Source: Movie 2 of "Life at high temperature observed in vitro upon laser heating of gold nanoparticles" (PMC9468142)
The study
The authors heat a microscopic area of a microscope's field of view by shining an infrared laser on a coverslip covered with gold nanoparticles, which absorb the light, so that heat-loving microorganisms can be watched on an otherwise room-temperature microscope.

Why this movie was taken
It compares two ways of preparing the sample. The cells are Geobacillus stearothermophilus, a rod-shaped, flagellated bacterium growing best around 60–65 °C, in LB medium in a layer about 15 µm thick between two coverslips. Left panel: with pre-incubation (in the paper, 1 h at 60 °C before going on the microscope). Right panel: without. Images are greyscale, unstained. "ON" presumably means the laser is on, and the red disc presumably marks the laser-heated area; it is an overlay, not a signal. The temperature reached here is not stated. The printed clock runs from 0h00 to 2h10 over 27 frames (about 5 min apart if evenly spaced). Scale bars 20 µm.

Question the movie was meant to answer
How do the bacteria in and around the heated area behave over time, in position and in number, and does pre-incubation make a difference?

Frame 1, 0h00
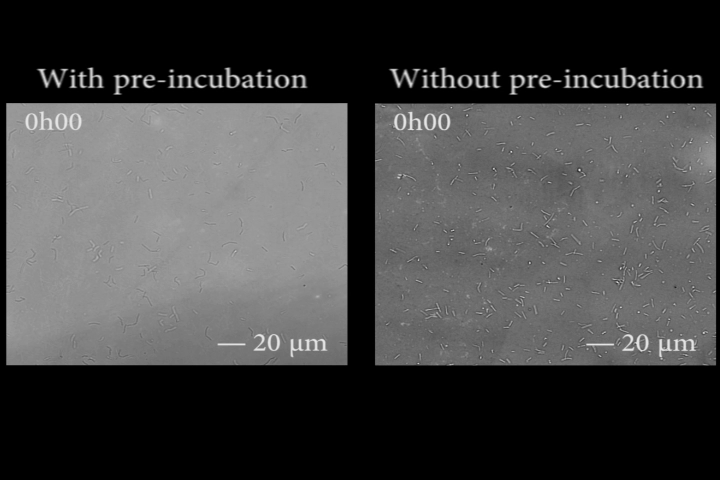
Geobacillus stearothermophilus is a thermophile whose enzymes, ribosomes and membrane are tuned to about 60–65 °C. One isolate grew at 60 °C but not at 37 °C or room temperature (PMC13248693), so in a cold sample growth and flagellar swimming should be weak or absent. In warm, nutrient-rich LB, each rod elongates by building new wall along its sides, then divides by a septum at mid-cell; daughters that separate late remain as chains. Heating one small area sets up a test with its own comparison: cells inside should be able to grow or swim, while neighbours in the same medium stay cooler, though heat diffuses outward, so they are not truly cold. Pre-incubation asks whether cells already warmed for an hour respond differently from cells that come straight from the cold.

For now both populations look dormant or idling, scattered across the whole field with no gathering at the future heated site, and neither "ON" nor the heated disc is displayed. The pre-incubated cells are sparser but often longer, thin, bent or chained, consistent with growth and incomplete separation during the hour at 60 °C. The other cells are mostly short, straight rods about 5 µm long, singly or in pairs, as expected of a non-growing culture. The bright dots among them could be spores or rods standing on end. Starting densities differ, so later numbers must be compared within each panel. One still cannot show motility.

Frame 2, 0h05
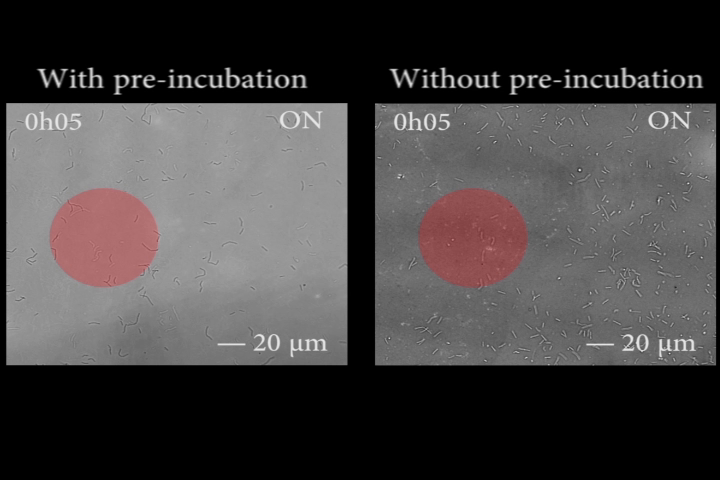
Heating splits the two populations within one interval. Without pre-incubation, rods have largely vacated the heated disc and a zone a few tens of µm around it, while the cooler side facing it looks more crowded. This suggests displacement rather than lysis, and five minutes is too short for growth to explain it. Bright clumps stay in place, so the whole field did not slide; the few rods left near one clump may be stuck to the glass.

Two mechanisms fit: passive drift down the temperature gradient (thermophoresis), perhaps helped by convection, or warmed cells whose flagellar motors restart and carry them away from excess heat. Tens of µm in five minutes needs well under 1 µm/s, so either is fast enough, and individual tracks are not resolved.

The pre-incubated cells clear only in part. Several single rods that lay around the group near the disc's centre are gone, and one or two others have shifted or turned, but that group and the chains around the rim hold their places. Whatever moves free rods therefore acts in this sample too, and most cells resist it. Adhesion acquired during the warm hour could hold them. Their darker outlines probably reflect focus, not physiology.

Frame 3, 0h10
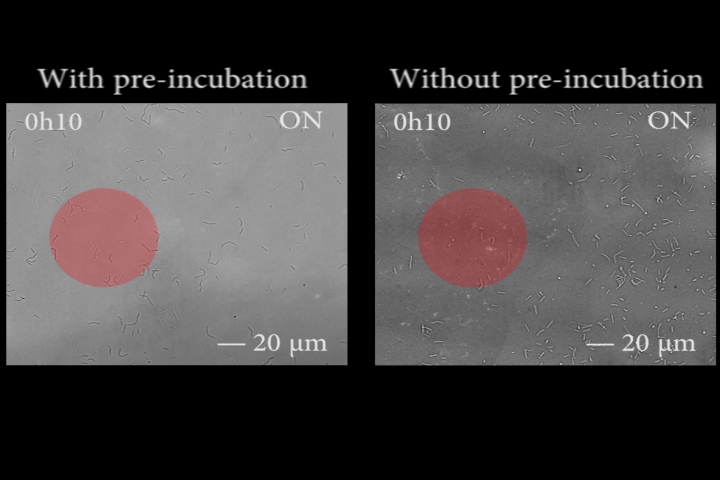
The cells without pre-incubation keep leaving the warmed region, but more slowly than in the first interval. The sparse zone around the disc widens somewhat, and the rods remain concentrated on the colder side facing it. Persistent displacement fits thermophoresis or convection as well as swimming. The bright clumps and dots inside the disc stay put, so material held on the glass resists whatever moves the free rods.

The pre-incubated population is mostly anchored. Bent chains inside the disc and beyond it keep almost the same shape and position, including both the dark and the pale cells, which probably lie at different depths. A few rods do turn, appear or disappear, so a minority is loose. Because cells far from the heat are equally still, attachment probably predates heating, supporting adhesion over a different swimming response.

Neither population shows clear growth. One extra short rod beside a chain below the disc could be an arrival or a separated daughter.

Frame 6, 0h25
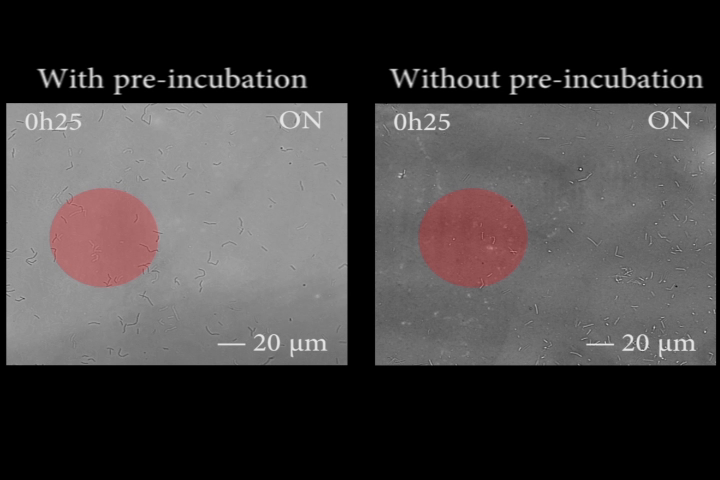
The cells without pre-incubation seem to vanish from the cooler side by 0h25, but much of this is probably a loss of focus rather than of cells. From 0h05 to 0h20 the crowd facing the disc thins gradually, by about a quarter. Then more than half of what remains fades within one interval, just as many fixed specks lose contrast and single rods held above and below the disc turn into faint outlines without leaving. The emptying of the heated zone was essentially complete before that, so it remains real displacement, by thermophoresis, convection or swimming. One cluster on the cooler side stays in place and is probably partly held to the glass. Nothing suggests mass lysis or growth.

The pre-incubated chains remain anchored, and those in the warmth may be starting to grow. The chain reaching the open-field rim gains a kink and traces about 16 µm, against 13 µm at 0h05, and two single rods well inside the disc are about 15–20% longer, whereas distant chains keep their shape. That contrast fits local wall synthesis without separation, but the gains are small enough for tilting to contribute. Pale cells appearing at the lower rim could be arrivals or chains tilting out of focus.

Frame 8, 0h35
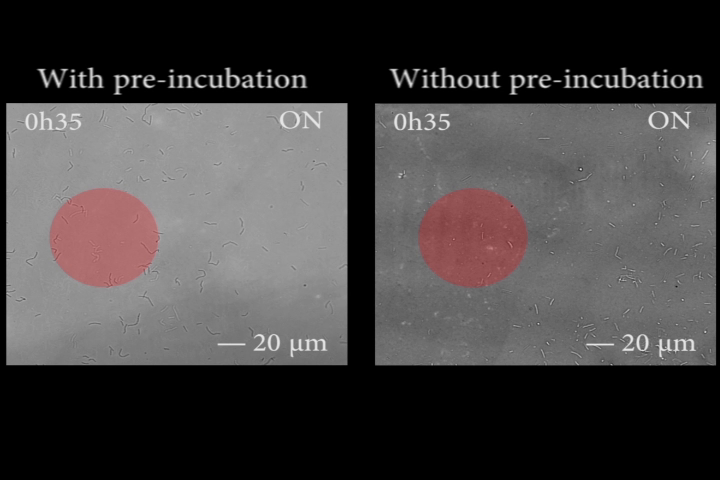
Growth in either population is still too slow to settle over ten minutes. The pre-incubated chain reaching the open-field rim keeps a length of about 16 µm from 0h25 to 0h35, and a single rod inside the disc goes only from about 6.4 to 6.6 µm. In other work a fast-growing Geobacillus strain doubles in roughly 20 minutes at 62–64 °C (PMC10689506), which would have added about 40% here, so growth, if present, is far below that maximum. Yet these cells have kept the length gained since 0h05, as slow elongation would. They may be recovering after cooling on the way to the microscope, or their local temperature may lie off the optimum. Away from the disc, short rods turn, appear or vanish, again a less firmly held minority among attached chains.

Without pre-incubation, the cleared zone persists and the cooler side changes little. A few rods near the clump inside the disc change orientation and number between frames, so the heated area is not completely closed to cells. Just outside the rim, one faint rod above and one below stay put while turning, as if tethered at a point. Exchange through drift, swimming or focus explains these changes better than division.

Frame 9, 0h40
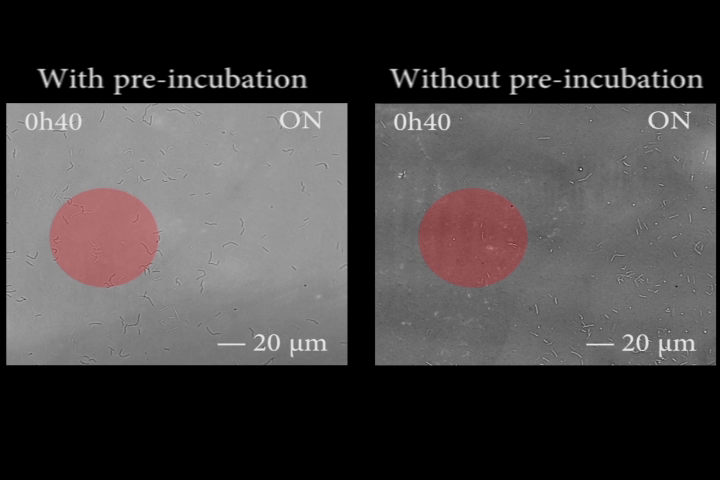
Pre-incubated chains at the disc's rim are now changing shape while their neighbours a few tens of µm away are not, which strengthens the hint of growth there. One chain crossing the rim on the open-field side reaches about 3 µm farther and ends in a new downward bend. Its traced length rises to about 22 µm, too large a step for five minutes of growth alone, so part of it probably tilted into view. Just below it, a hooked chain is replaced by several differently angled segments, and a group on the lower rim opens out while part of it turns pale. Wall elongation in unseparated daughters could buckle and push chains this way, although a partly detached chain pivoting in depth would look similar. Single rods are a cleaner test: two well inside the disc now measure about 7.5 µm each, against under 6 µm at 0h05. A pale rod beside them also swings round. Short rods far below the rim turn, appear or vanish.

Without pre-incubation, the cleared zone persists. The tethered rods just above and below the disc are faint, and neither is clearly longer. The cooler side exchanges rods without a clear net change.

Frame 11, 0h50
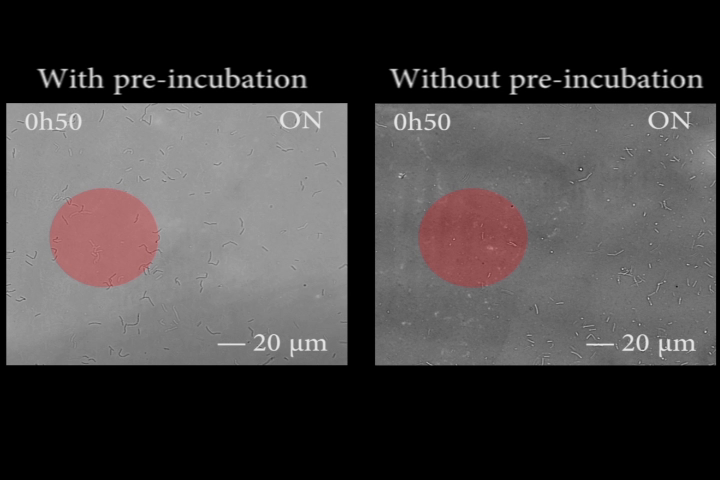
The pre-incubated chains hold the length they have gained, as expected of slow growth. The chain across the open-field rim changes little in these ten minutes and still traces about 22 µm, against 13 µm at 0h05, so its gain has not reversed as a simple pivot might. A single rod inside the disc measures about 7.6 µm against 5.6 µm at 0h05. Beside the lower rim, pale rods straighten and turn, and a darker curved chain replaces one of them. Farther out, loose rods shift while the branched chains hold still, so the warm cells alone are lengthening.

Without pre-incubation, a survivor begins to grow. The faint rod held in place just below the disc was 5–6 µm until 0h35 and is now nearly 10 µm and slightly curved. It is out of focus, but it lengthens at the same site from frame to frame, which fits wall elongation better than a passing cell. The cooler side keeps exchanging cells, its cluster loosening and rearranging without a net change in the visible population. The heated zone remains nearly empty, with no sign of recolonisation.

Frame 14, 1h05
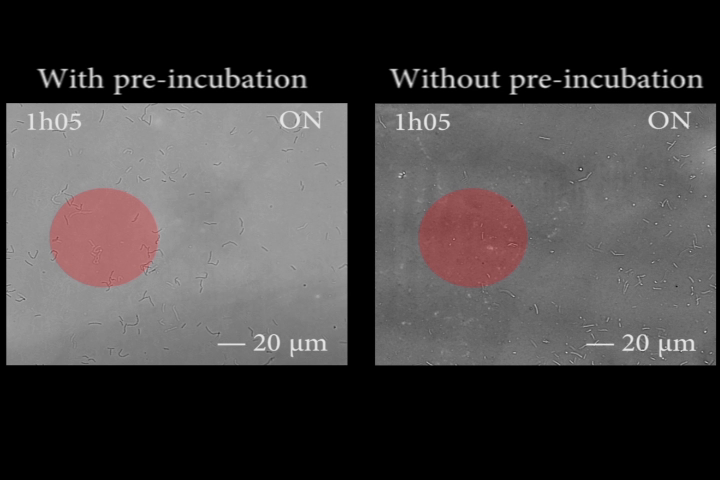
Growth is now the better explanation for the pre-incubated cells, and it is not confined to the rim. The group of pale rods near the disc's centre bends into a packed set of loops by 1h05. The chain crossing the open-field rim branches and folds at its inner end, reaching a total of about 31 µm, against 22 µm at 0h50. Along the lower rim, separate curved rods become a denser, crossing tangle, and a pale loop appears at the opposite upper rim. Chains a few tens of µm away keep nearly identical outlines, so focus drift across the whole field cannot explain the contrast. Wall synthesis without daughter separation makes anchored chains buckle and loop like this, although captured loose rods could also thicken the tangle: pale rods beside it shift outward toward a neighbouring chain. Short rods farther below come and go between frames, showing transport rather than division.

Without pre-incubation, the rod held just below the disc has become a curved chain of about 12 µm, up from nearly 10 µm at 0h50, so a retained cell is growing there too. The disc itself stays sparse, and the cooler side exchanges rods without a clear net loss.

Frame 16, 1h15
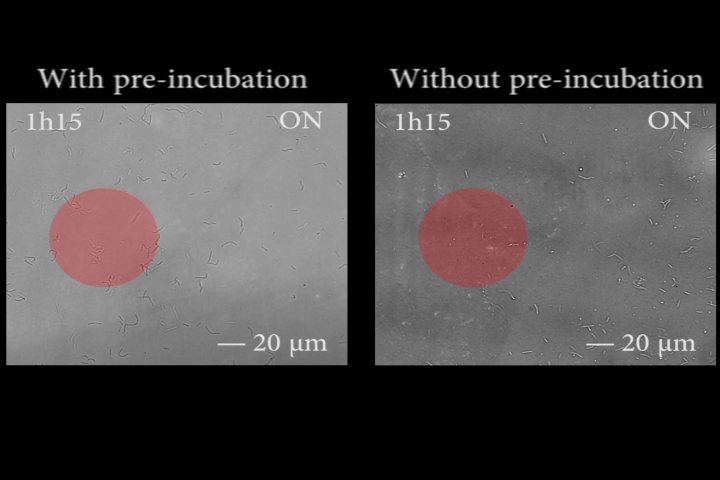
Growth of the pre-incubated cells in the warmth is firmer because the gain persists instead of reversing. On the open-field side, the folded chain acquires extra kinked segments by 1h10 and keeps them at 1h15, nearly bridging the gap to the short rods above it. The tangle below sends long, side-by-side rods outward past the rim, and pale cells spread outward at the opposite upper rim and just below the disc. The group near the centre stays knotted into loops with a triangular tail, so the middle of the disc is not too hot for growth. Chains a few tens of µm away keep their outlines. Wall elongation without daughter separation probably makes these anchored chains buckle and push outward, although captured drifters may contribute: one dark rod beside the rim at 1h10 has shifted or been replaced by 1h15.

Without pre-incubation, the chain held below the disc lengthens slightly, to about 14 µm, while the cooler side shows no clear net change and the cleared zone is not repopulated. Growth is thus limited to the few cells that stayed near the heat.

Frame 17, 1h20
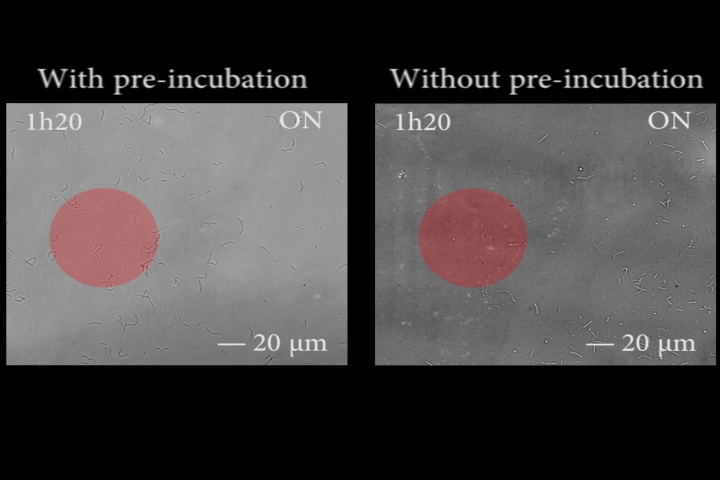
Anchored pre-incubated cells in the warm zone continue to gain small amounts of shape and length, while loose cells come and go around them. A straight rod well inside the disc, about 9 µm long after starting under 6 µm, becomes a kinked, two-part chain, as a dividing cell whose daughters stay joined would. The hook on the rim away from the open field curls nearly into a ring. Most of the large chain across the open-field rim holds, but with its length doubling over roughly 50 minutes so far, only a few per cent would be gained in five minutes, so this is no sign of arrest.

The side-by-side rods pushed outward from the lower tangle are rearranged: a pale rod and a separate curved dark one now lie there, so part of that spread was loose, turning or tilting cells. Pale rods also lie beside a hooked chain about 20 µm away, probably as arrivals.

Without pre-incubation, rods on the cooler side still exchange and the disc remains nearly empty, but the chain held just below it keeps extending along a smooth curve.

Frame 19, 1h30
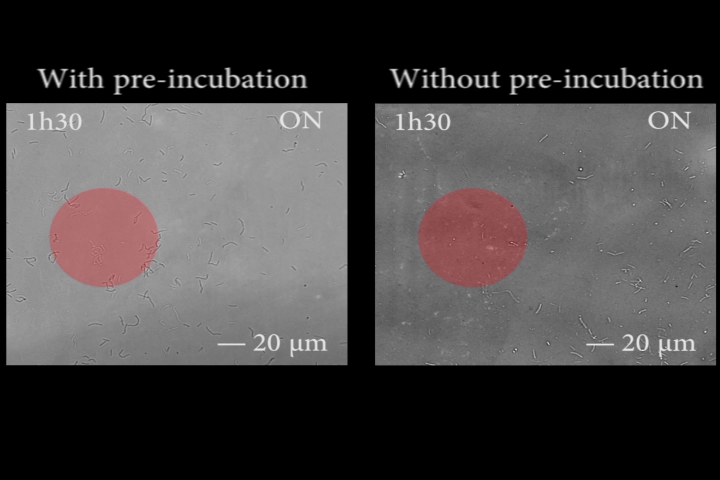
Pre-incubated chains in the warm zone keep adding segments, which strengthens the case for growth there. On the open-field rim, the upper chain becomes two nearly parallel strands, and the folded chain below it pushes a dark segment outward across the rim by 1h30. Extra short segments also appear just inside the disc's lower rim. The kinked chain deeper inside keeps its looped end, so that shape was not just a passing rod, and the group near the centre stays folded into loops. Chains a few tens of µm away keep their outlines. Wall synthesis and division without daughter separation would produce this local crowding. Capture of loose cells still contributes, probably: a pale curved rod at the rim is seen at 1h25 but not at 1h30, and short rods in the cooler area turn, appear or vanish.

Without pre-incubation, the faint chain just below the disc lengthens steadily, to about 23 µm from 14 µm at 1h15. Above the disc, the faint rod held near the rim has become a faint angled pair. Both persist at one site, so they are growing, not arriving. The disc stays nearly empty, and the cooler side exchanges rods without a net loss.

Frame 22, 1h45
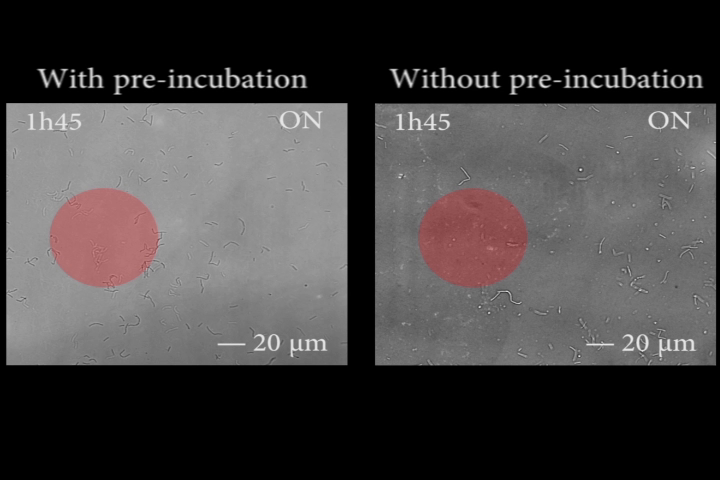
Cells without pre-incubation that stayed beside the heat are now plainly growing. Just below the disc, the faint chain becomes sharp and arched at 1h35, but it had already reached about 23 µm at 1h30 and extends through 26 µm to about 30 µm by 1h45, so it lengthened in place rather than being carried in. The angled pair above the disc likewise sharpens at 1h35 at the site of a single tethered rod that measured about 7 µm early on. Wall elongation and division without separation account for both. Many other cells sharpen in the same frame, as do fixed specks, so the apparent return of rods to groups on the cooler side is mostly a change of focus, not recolonisation. The disc itself stays sparse.

Pre-incubated cells also keep gaining. The loops near the disc's centre open into a larger tangle, the rod that kinked inside the disc becomes a fork, and a curved strand extends at the lower rim, while distant chains keep their outlines. Short rods come and go there, and pale rods settle beside a hooked chain outside the rim, showing that loose cells can still attach.

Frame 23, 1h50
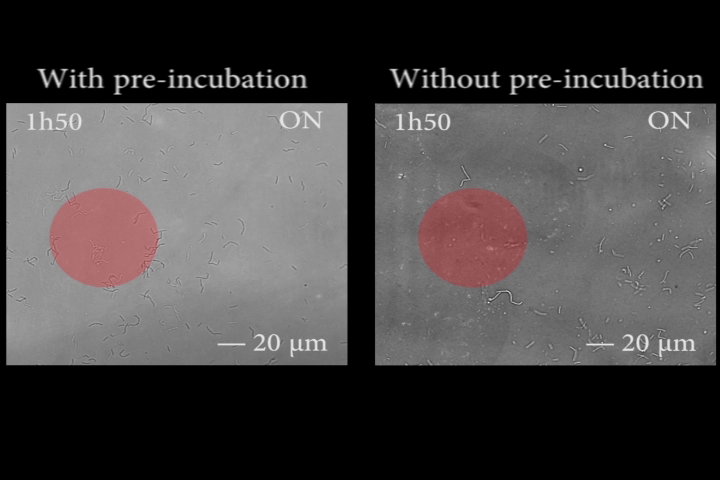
Attachment still separates two behaviours in the pre-incubated cells. Beyond the open-field rim, the arched, curved, hooked and branched chains keep their bends and lengths through 1h50, so these cooler cells remain held to the glass with no measurable wall growth. Single rods and short pairs around them turn over within the same five minutes: two upright rods stand where horizontal ones lay farther out, several others vanish or appear, and a straight pale rod beside the arched chain gives way to a curved one at another angle. Such exchange is too fast for growth and fits drift, swimming or cells passing through focus. Rim chains change little, as expected when five minutes is a small fraction of their doubling time.

Without pre-incubation, the long arched chain below the disc persists and the angled pair above it continues to lengthen, its lower arm acquiring a second bend and its total reaching nearly 23 µm, against 17 µm at 1h35. These retained cells are growing in place. Cooler-side rods redistribute among their groups while the disc stays sparse, which is transport rather than multiplication.

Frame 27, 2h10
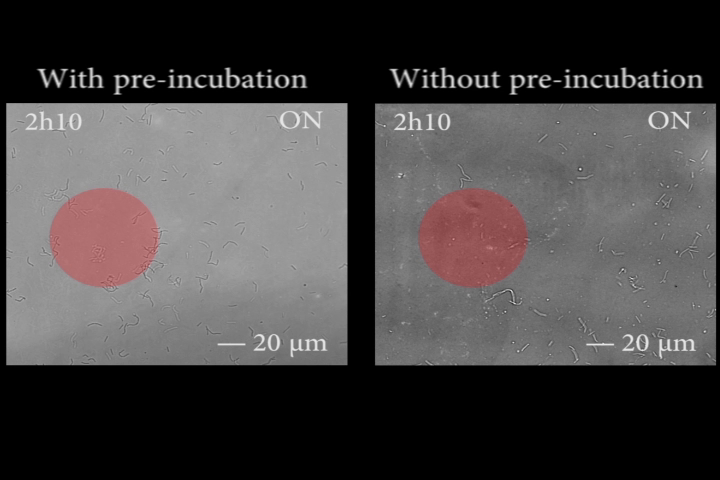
Over these last 20 minutes warm, attached cells in both populations keep growing. The pre-incubated group near the disc's centre packs into a compact ball of crossing rods, the rim away from the open field sprouts branches outward, pale strands spread at the upper rim, and the lower-rim group thickens into nested arcs. The segments crowding the open-field rim also multiply. Chains far from the heat hold their outlines, so this is local wall growth and division rather than a change of focus.

Attachment comes in degrees. Far from the heat, one short pre-incubated rod changes angle in every frame yet keeps its place, as if tethered at one point, and a rod without pre-incubation beyond the disc also swings in place. Some turning rods are therefore held at one end rather than loose. Brownian motion, flow or flagellar rotation could turn them; truly loose cells still appear and vanish.

Without pre-incubation, the arched chain below the disc becomes partly doubled, at least 35 µm long, and the angled pair above it folds into several arms totalling about 30 µm, up from nearly 23 µm. The disc stays sparse, so the two preparations differ mainly in how many cells are retained near the heat, not in whether retained cells can grow.

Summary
*Geobacillus stearothermophilus* grows only when warm, so local heating should let some cells grow while cooler neighbours idle. At 0h00 both populations are scattered; the pre-incubated one is sparser, with more long or bent chains. Without pre-incubation, rods vacate the disc and its surroundings by 0h05 and briefly crowd the cooler side. This is displacement by thermophoresis, convection or swimming, since growth and death cannot explain it. Much of the later thinning on the cooler side, at 0h25, and the apparent return at 1h35 coincide with focus changes. Pre-incubated chains mostly stay while some single rods leave, so attachment probably predates heating.

Pre-incubated cells in the disc and on its rim lengthen slowly from the start and clearly by 1h05: the chain across the open-field rim goes from about 13 to 31 µm between 0h05 and 1h05, and the group near the centre loops and then packs densely by 2h10. Distant chains keep their outlines. Without pre-incubation, two single rods that stayed just outside the rim also become chains, from about 5 to at least 35 µm below the disc and from 7 to 30 µm above it. Wall elongation and division without separation explain these gains.

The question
For position the difference is clear: cells without pre-incubation leave the heated area (0h00 against 0h05) and it stays sparse to 2h10, whereas most pre-incubated cells remain. For number, the pre-incubated cells multiply in and around the disc (0h05 against 1h05, 1h30 and 2h10) and not tens of µm away, while the other population grows only from the few retained cells at the rim. Those grow at least as fast, the chain below the disc doubling in about 40 minutes, against about 50 minutes for the traced pre-incubated rim chain. Pre-incubation therefore seems to matter mainly by keeping cells in the warmth, not by enabling growth. One field per condition, unequal starting densities, overlapping chains and an unstated temperature limit the conclusion.

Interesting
First, growth is confined to the disc and a band just outside it in both panels, and includes a group near the centre, so the middle is not too hot here. In a companion movie of this study with mapped temperatures, cells proliferate mainly between about 55 and 65 °C. Confidence is high for the pattern, moderate for temperature as its cause. Varying laser power while mapping temperature should move the growing zone.

Second, chains far from the disc stay anchored mostly after pre-incubation, suggesting that the warm hour induces surface adhesins, matrix or flagellar attachment; longer chains may simply touch the glass at more points. Confidence is moderate for retention, low for mechanism. Washing both preparations under controlled flow, with flagellar or matrix mutants and an equal-density control, would test this.

Third, loose rods clear the warm zone within five minutes, and some rods turn in place as if tethered. In another companion movie, cells that only wriggle with the laser off include several that make long, curved runs once it is on, which makes swimming a plausible contributor here. Five-minute frames cannot show it, so confidence is low to moderate. Fast imaging of live, killed and non-flagellated cells, alongside inert beads, would separate thermophoresis, convection and motility.

